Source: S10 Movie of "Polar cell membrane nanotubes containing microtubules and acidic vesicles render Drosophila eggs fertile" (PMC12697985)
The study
The authors use fly genetics, drugs and live imaging of dissected egg chambers to study the polar cells, a pair of specialised follicle cells at the centre of the border cell cluster, in late oogenesis, and to test what the cytoskeleton does in their shape.

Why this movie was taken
It appears to be the untreated control for egg chambers overexpressing the microtubule-severing protein Spastin in polar cells. It shows one stage 12 egg chamber, in a single panel. Genotype in the caption: upd-Gal4; UAS GFP/UAS GFP (the main text gives UAS mCD8-GFP, a membrane form, for this control). The upd-Gal4 driver expresses GFP (green) specifically in the polar cells; grey is transmitted light. Scale bar 20 µm. No clock is printed. The caption gives 2 h in total, played at 5 frames per second; the methods give one frame every 2 min, which does not fit 26 frames over 2 h, so the exact interval is unsure.

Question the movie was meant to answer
How do the shape and extent of the GFP-labelled polar cells behave over time in a control egg chamber?

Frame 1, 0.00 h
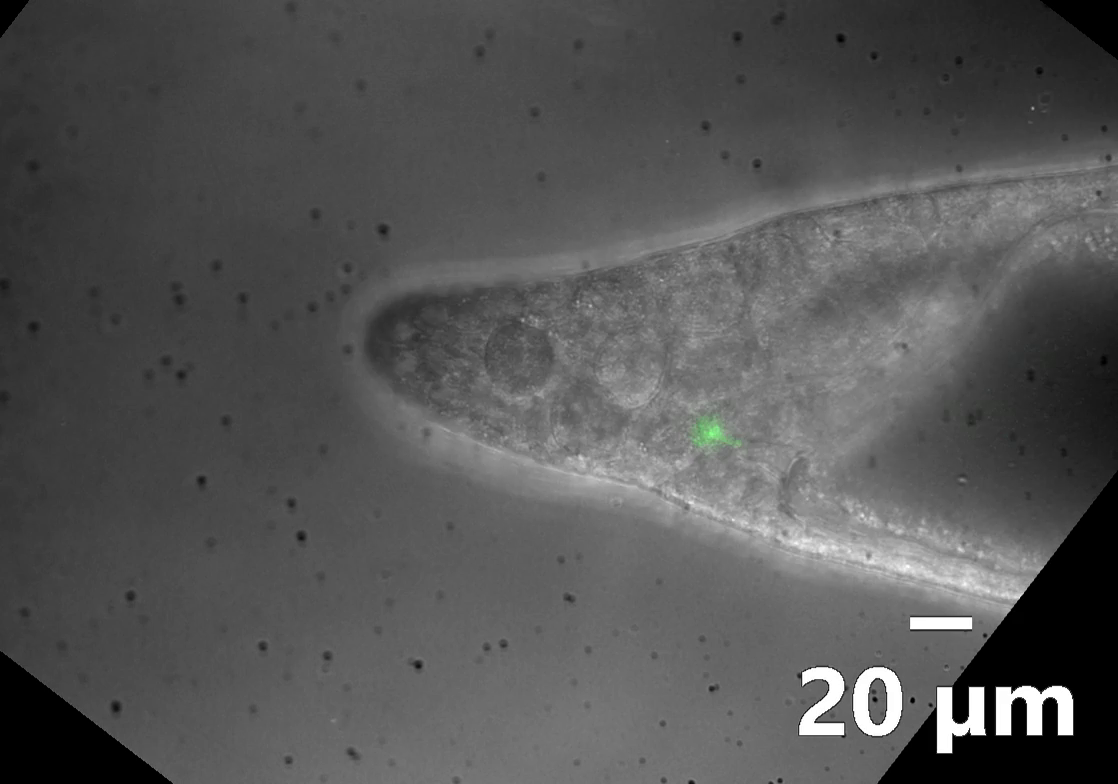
The anterior end of a late egg chamber is building the micropyle, the eggshell channel through which sperm will later enter. Shrunken nurse cells, which empty most of their cytoplasm into the oocyte before this stage, fill the tapering tip, where at least two large round nuclei remain visible. The dense, yolk-rich oocyte lies behind them, bordered by follicle cells that secrete the eggshell. From other work, the border cell cluster carries the two polar cells through the nurse cells to the oocyte by stage 10 (PMC6922378); the cluster then takes part in forming the micropyle, and cytoplasmic projections from it act as the mould for the canal (PMC5067561).

Here upd-Gal4 drives GFP only in the polar cells, so the signal reports their extent, and the unlabelled border cells around them cannot be outlined. The pair forms one compact patch, roughly 15 µm long including a short, tapered projection toward the oocyte. The process is therefore probably either just beginning or partly out of focus. A faint unlabelled line already runs at least 10 µm beyond its tip toward the oocyte, and a curved structure, perhaps forming eggshell, marks the oocyte's anterior margin. As the control for microtubule severing by Spastin, this chamber tests whether polar cells with intact microtubules extend, hold or retract that process.

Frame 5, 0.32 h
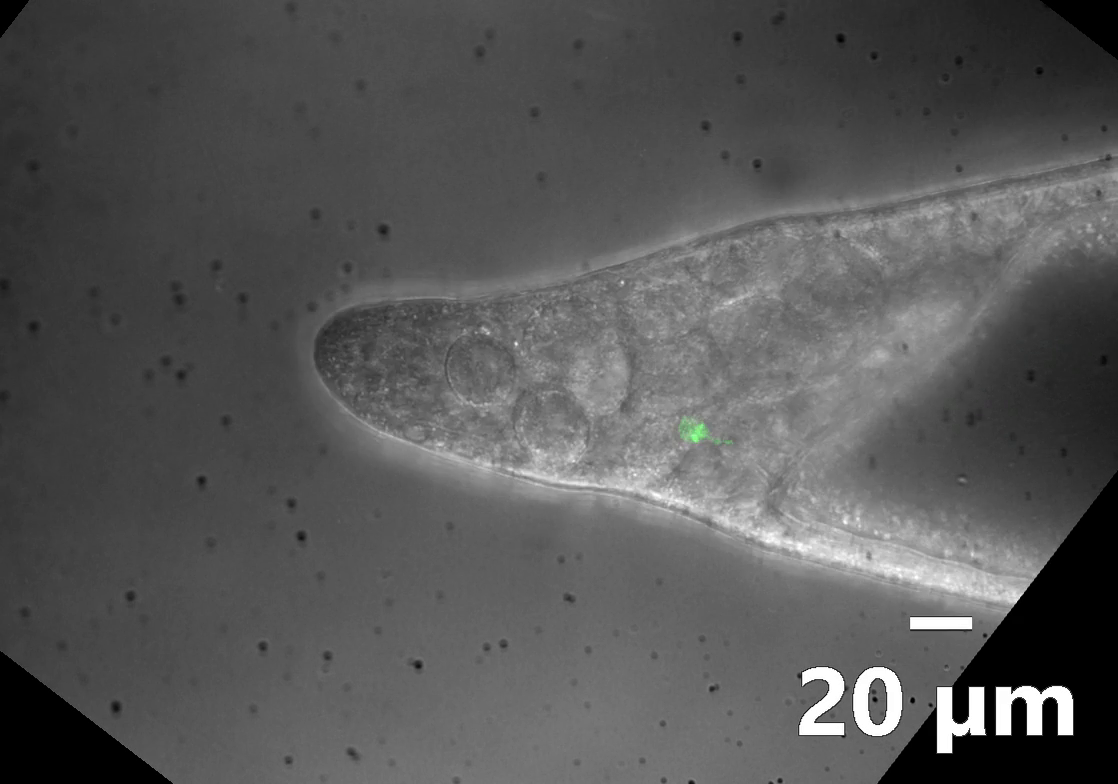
The polar cells hold their process toward the oocyte while the nurse cell compartment in front of them shifts and lengthens. The GFP-labelled pair now resolves into a rounder, more compact body with a thin, beaded process about 8 µm long. The process persists throughout, blurring only briefly, so there is no sign of retraction. It was already about 6 µm long at 0.08 h, when the bodies were nearly as sharp as now, so the secure gain within this interval is only about 2 µm; the shorter view at 0.00 h is blurred.

The nurse cells' anterior tip advances about 17 µm and their nuclei about 13 µm, but the polar cells only about 5–6 µm and the oocyte margin beside them about 4 µm. The polar cells are thus probably carried with the tissue around them rather than crawling. A third nurse nucleus becomes distinct as the focal plane shifts, so the chamber may be settling or tilting; pressure from its follicle cells or muscle sheath, if still attached, is another possibility. The nurse nuclei remain intact and round, with no visible breakdown.

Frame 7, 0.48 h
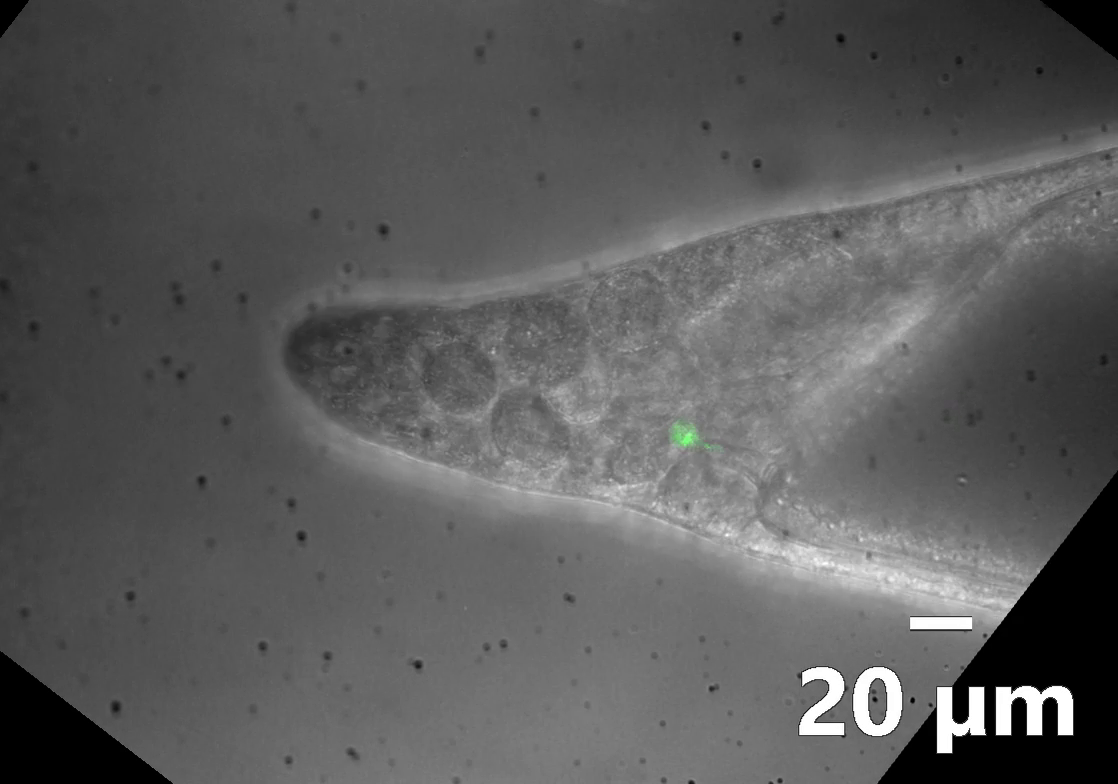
The polar cells keep their process pointed at the oocyte, with neither clear growth nor retraction. The GFP-labelled body stays rounded and the process about 6–8 µm long. Its signal is stronger midway and fainter again by the end, so the change is more likely focus than remodelling.

The nurse cell compartment continues to lengthen at a similar pace: its tip advances about 9 µm and its nuclei about 8 µm. The polar cells move only about 3 µm and the oocyte margin beside them 4–5 µm, so these two still travel nearly together, which supports passive displacement of the polar cells. The compartment's outline also broadens and another nurse nucleus comes into view, which favours settling, flattening or a changing focal plane over circumferential squeezing. The nuclei remain round.

Curved, paired lines that were faint at the start are now clearer between the process and the oocyte's anterior margin. They may be edges of the forming micropyle or neighbouring follicle cells; improved focus, rather than new secretion, could explain their clearer appearance.

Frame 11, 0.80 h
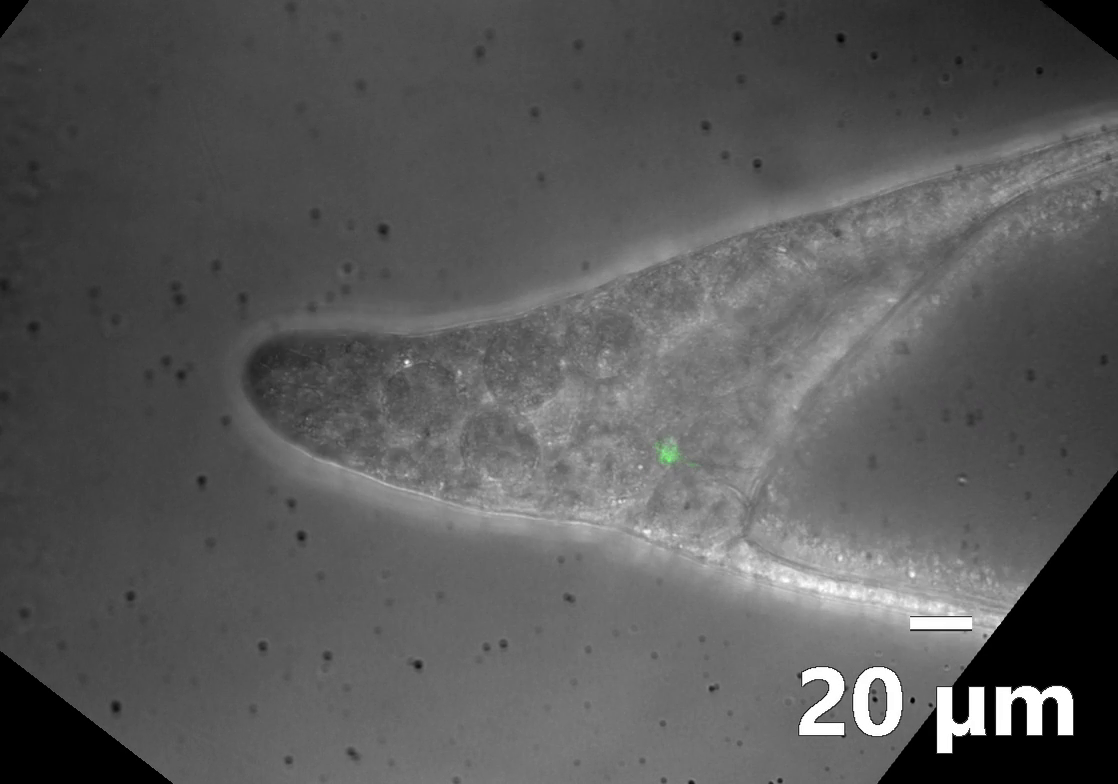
The polar cells keep their process and hold their position relative to the oocyte, although the tissue around them is still shifting. The GFP-labelled process dims, then reappears as a beaded strand about 8 µm long pointing at the oocyte's anterior margin, and dims again by the end. Because the cell bodies fade and brighten with it, focus is a better explanation than repeated retraction and growth, and the shorter final process is not evidence of collapse.

The nurse cell tip moves about 15 µm, its nuclei 11–14 µm, and the polar cells and nearby oocyte margin each about 8 µm, leaving the centre of the cell bodies near 31 µm from the margin, as at the start. The polar cells are thus probably carried with the forming micropyle region. Fine lines continue from the process to the margin, consistent with a developing canal, though they are unlabelled.

Meanwhile the dense oocyte transmits steadily more light and its anterior boundary becomes a distinct line. Thinner or less scattering yolk in the light path, or a boundary turning edge-on, could each do this.

The leading nurse nuclei are less distinct at the end, from focus change or perhaps early breakdown.

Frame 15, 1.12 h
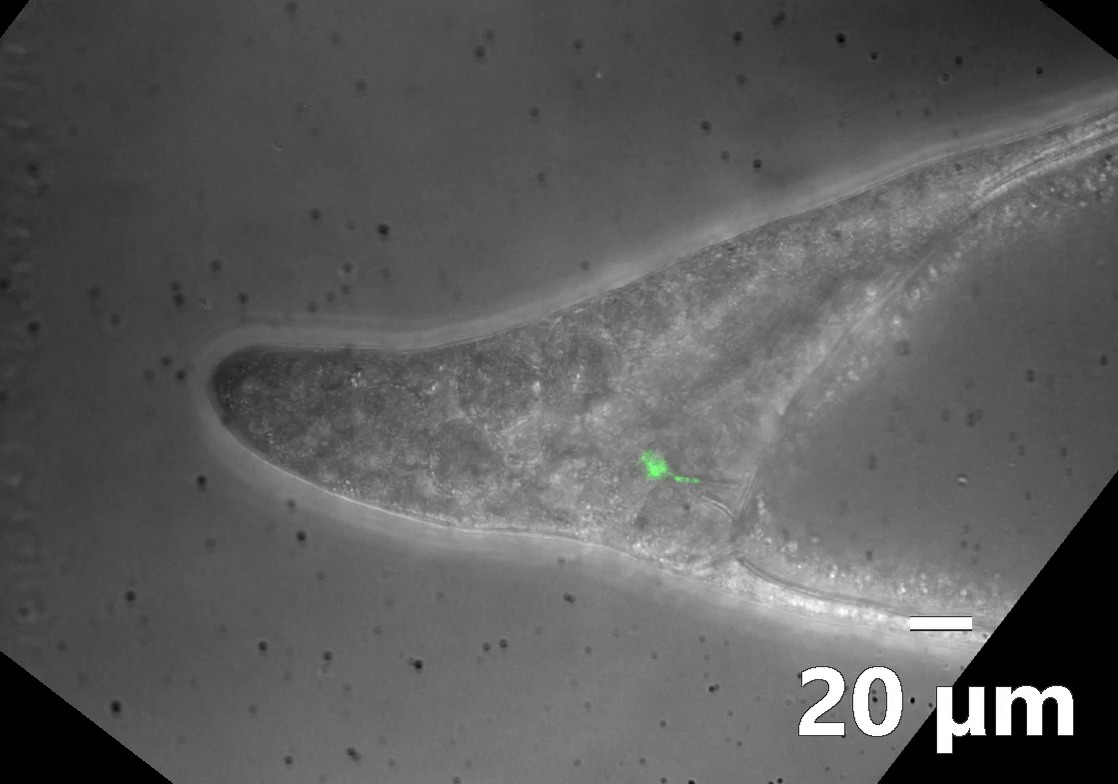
The polar cells lengthen their process slightly toward the oocyte. Its GFP signal brightens, weakens and brightens again, yet its reach beyond the cell bodies rises from about 8 µm at 0.88 h to 9–10 µm at 0.96 h and stays there, with the tip now about 16 µm from the centre of the bodies. The dim view at 1.04 h is as long as the bright one at 1.12 h, so the brightness changes come from focus rather than cycles of growth and retraction, while the small gain may be real. Intact microtubules may help the process extend, but the control alone cannot show that.

A thin unlabelled line continues roughly 15 µm from the GFP tip to the oocyte margin. It is probably part of the micropyle canal, though a distal process too thin or out of focus to detect could lie within it.

The nurse cell tip advances another 11–13 µm, while the polar cells move about 6 µm and the adjacent margin a similar distance, supporting shared passive displacement. Nurse nuclei behind the leading pair have clear round outlines at 0.88 h before blurring again, which weakens the earlier suggestion of nuclear breakdown; the leading pair fades from view and cannot be judged.

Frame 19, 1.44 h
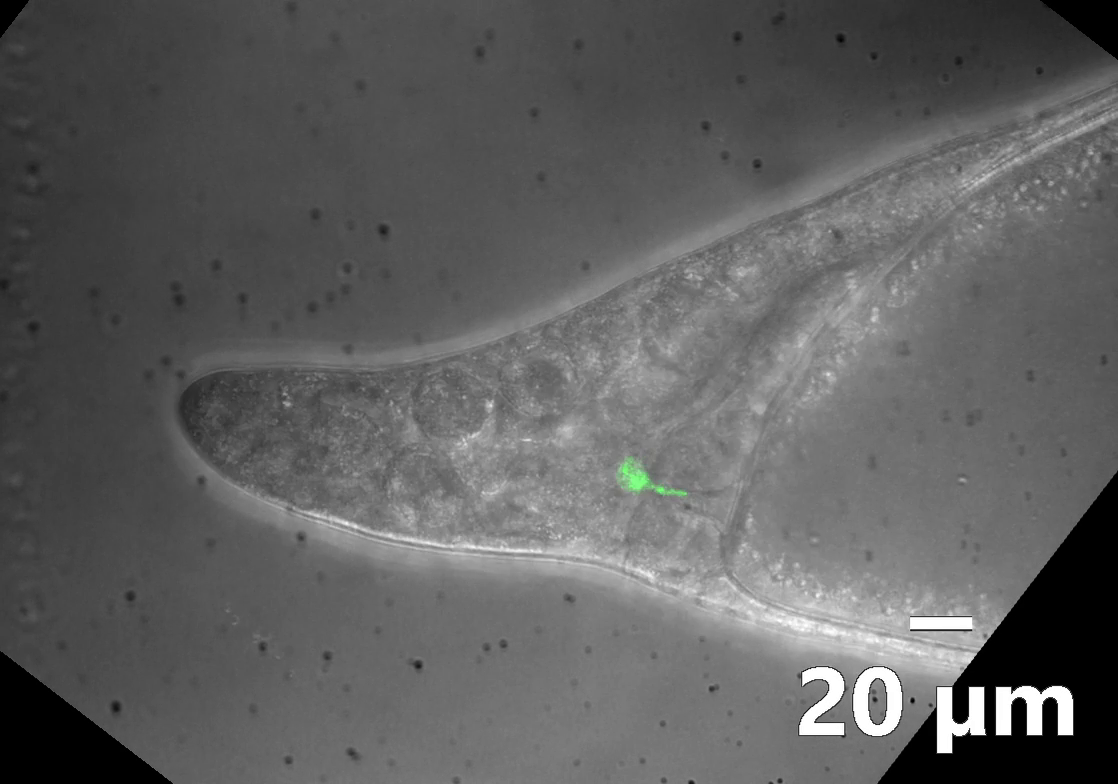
The polar cells keep lengthening their process toward the oocyte. The GFP strand weakens at 1.20 and 1.36 h and returns at 1.44 h as its clearest view so far, about 11–12 µm beyond the cell bodies. It already reached 11–12 µm in the dim view at 1.36 h, longer than in the bright views before 1 h, so better focus does not explain the gain of 1–2 µm over this interval. Real extension is the better reading, although a tilt of the chamber could contribute.

Nurse cell tip and nuclei shift roughly 12–16 µm, the polar cell bodies about 7 µm and the oocyte margin about 4–6 µm. The bodies thus draw 2–3 µm away from the margin while the process tip keeps its distance of about 16 µm from it and stays aligned with the unlabelled line. If the process is held in the forming micropyle, the body moving anteriorly may be drawing it out, but this is a guess.

At least four nurse nuclei now have clear, round outlines, further weakening the earlier suggestion of nuclear breakdown.

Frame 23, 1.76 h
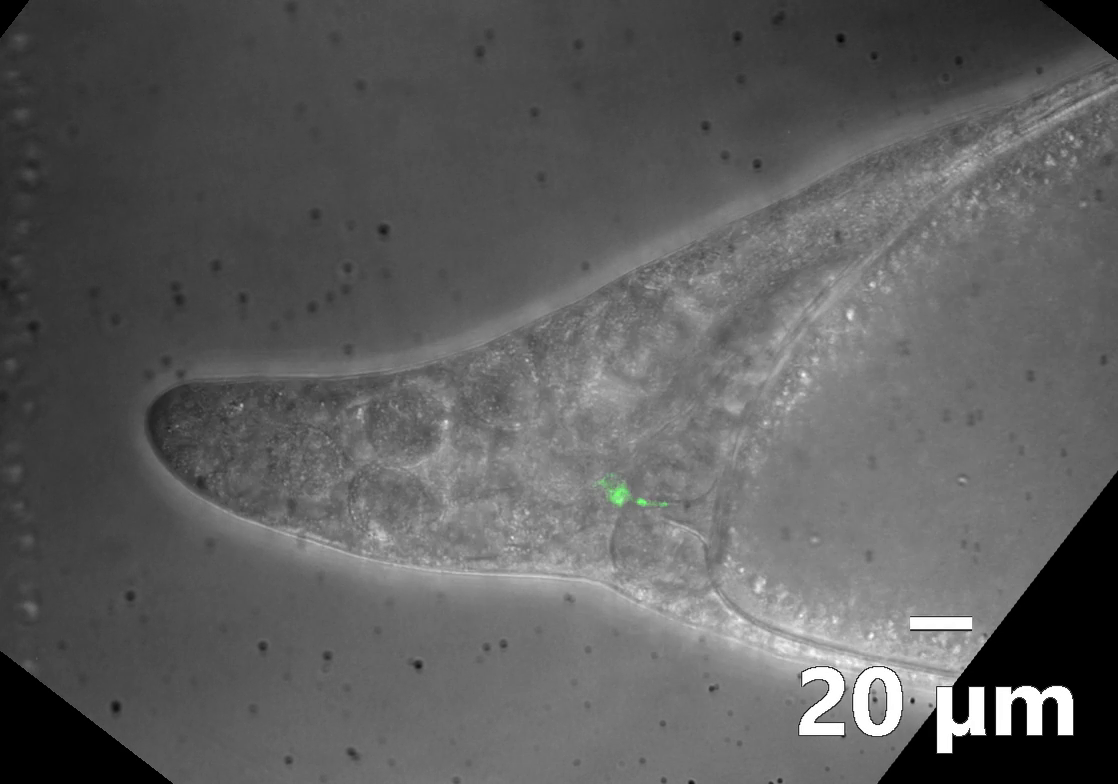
The polar cells keep the longer process they showed at 1.44 h. Its GFP signal dims at 1.52 h, but even then the strand can be followed about 11 µm beyond the cell bodies, and it reaches about 12 µm at 1.76 h. Holding this length through both dim and bright views makes real extension since the 8 µm seen before 0.9 h more likely than focus. The strand looks detached from the bodies at times but rejoins them at 1.60 h, so the gap is probably an out-of-focus neck rather than breakage. The bodies now show a bright part at the process base and a fainter part anteriorly, perhaps the two cells at different depths.

Bodies, process tip and oocyte margin all shift about 7–8 µm and the nurse nuclei about 15 µm, so the process is carried along without further stretching in this interval. Its tip stays roughly 15 µm from the margin, joined by the unlabelled line, which now flares where it meets the oocyte. Beside it, a rounded, unlabelled profile sharpens. It sits between the outer epithelium, the oocyte margin and the canal line, so it is probably a group of follicle cells that moved in over the oocyte rather than a nurse cell remnant. Nurse nuclei remain round.

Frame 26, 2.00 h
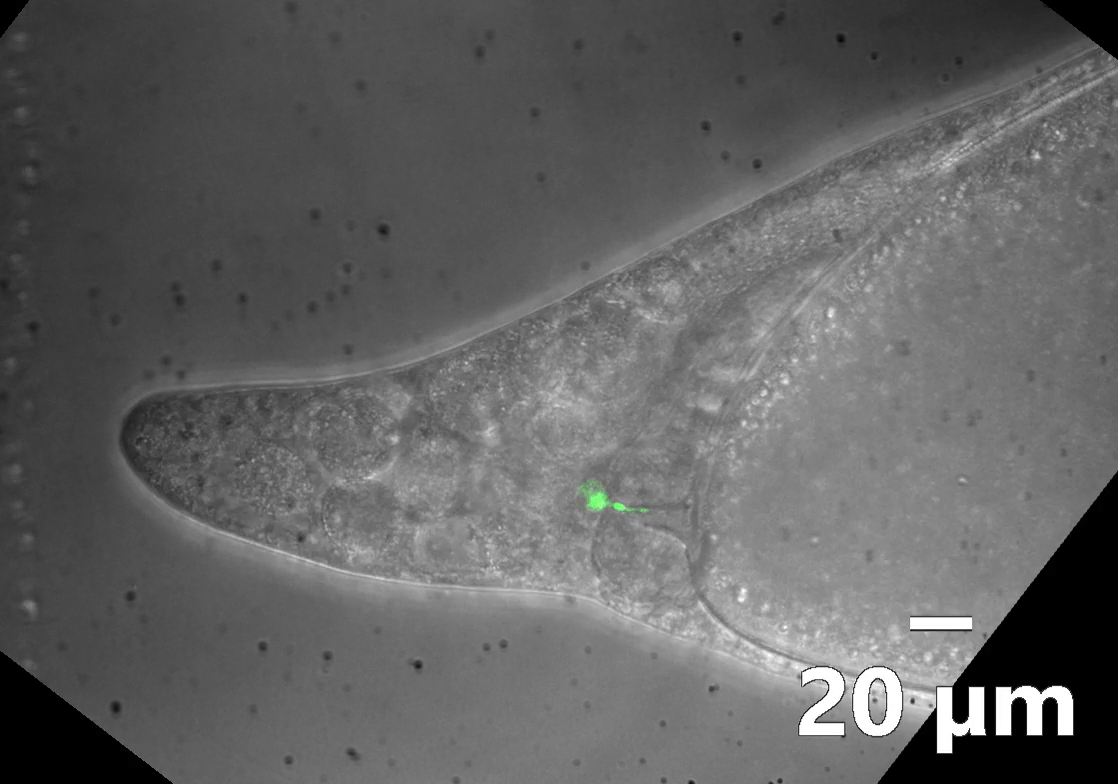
The polar cells end the movie with their process intact, still directed at the oocyte. The GFP strand is continuous or nearly so with the cell bodies and keeps its reach of about 12 µm, which supports the view that earlier gaps were poor focus rather than breakage. Over the whole movie the control polar cells show no retraction. Their process roughly doubles from the 6 µm first seen clearly at 0.08 h, a slow gain of about 3 µm per hour on the assumed 2 h timescale. The gain persists through dim frames, so focus alone does not account for it, though chamber tilt is not excluded.

Bodies, process tip and oocyte margin all shift about 6–7 µm, so the tip stays about 15 µm from the margin and the whole micropyle region is probably carried along together. The unlabelled line now runs straighter between two rounded profiles, probably follicle cell groups flanking the forming canal; the dark spot on it is fixed in the field and is not part of it.

Nurse nuclei shift 10–17 µm against 8–9 µm for the compartment's tip, suggesting that contents crowd anteriorly or the chamber tilts. They remain round, without visible breakdown.

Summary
The micropyle forms where the border cell cluster meets the oocyte. From other work, the cluster helps build it, and cytoplasmic projections from it mould the canal (PMC5067561). Here upd-Gal4-driven GFP shows a compact polar cell pair whose oocyte-directed process slowly lengthens. It reaches about 6 µm beyond the cell bodies at 0.08 h, 8 µm at 0.72–0.88 h, 10 µm by 1.12 h and about 12 µm from 1.44 to 2.00 h. It dims and returns repeatedly through focus, but the late dim views are still longer than the early bright ones, so the lengthening is probably real.

The chamber does not hold still. The nurse cell tip advances roughly 85 µm, the polar cells about 43 µm and the oocyte margin beside them about 35–40 µm. The polar cells stay some 30–35 µm from that margin, so they are probably carried with the micropyle region rather than crawling. An unlabelled line, probably canal, runs on from the process tip toward the margin and is visible from the start. Nurse nuclei remain round whenever focus allows them to be seen. Times assume a 2 h movie; the true interval is uncertain.

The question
Control polar cells keep a compact body and extend a thin, oocyte-directed process that roughly doubles its visible reach, from about 6 to 12 µm, without lasting retraction, breakage or collapse. The frames at 0.08, 0.72, 1.12, 1.44 and 2.00 h show this best. Chamber tilt could add to the apparent gain, and GFP may miss a very thin distal end. Another control chamber of the same genotype (S3 Movie) also extends a process, from no clear projection to about 10 µm. So does the Spastin-expressing chamber (S11 Movie), which ends near 8 µm. Spastin alone therefore did not block extension there, and single chambers cannot show whether it slows it. This control cannot by itself show that microtubules are needed.

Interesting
1. The oocyte's anterior boundary advances further on the side away from the polar cells (roughly 55–60 µm along the chamber axis) than beside them (about 35 µm), and becomes steeper. The deep yolk also transmits about three times more light by the end, against a steady background. The same lightening and a nurse cell tip advance near 80 µm occur in the Spastin chamber, so they do not depend on polar cell microtubules being left intact. The oocyte may be swelling or rounding, or the chamber may be settling or tilting. That it happens is well supported; its cause is unknown. Volumetric imaging with a membrane marker and controlled osmolarity would separate these.

2. The GFP process ends about 15–18 µm short of the oocyte margin, while an unlabelled line continues and is already there when the process is short. The process may be extending along a path that other cells have laid down, or its distal end may be too thin to detect. The gap is seen repeatedly (moderate confidence), but its cause is unknown. A brighter membrane marker with an eggshell protein label, or electron microscopy, would test it.

3. As the process lengthens, the cell bodies draw about 3–5 µm away from the oocyte margin while the tip-to-margin distance changes little. Part of the length may therefore come from the body being pulled anteriorly with a held tip, rather than from tip growth. Low confidence, because the margin changes focus; cutting the process by laser, or tracking marks along it, would test this.

4. The process is beaded, with a distinct swelling near its base from about 1.6 h. Beads could be membrane cargo, local swellings or parts passing through focus. Low confidence; fast z-stacks with microtubule and vesicle markers would show whether they move.

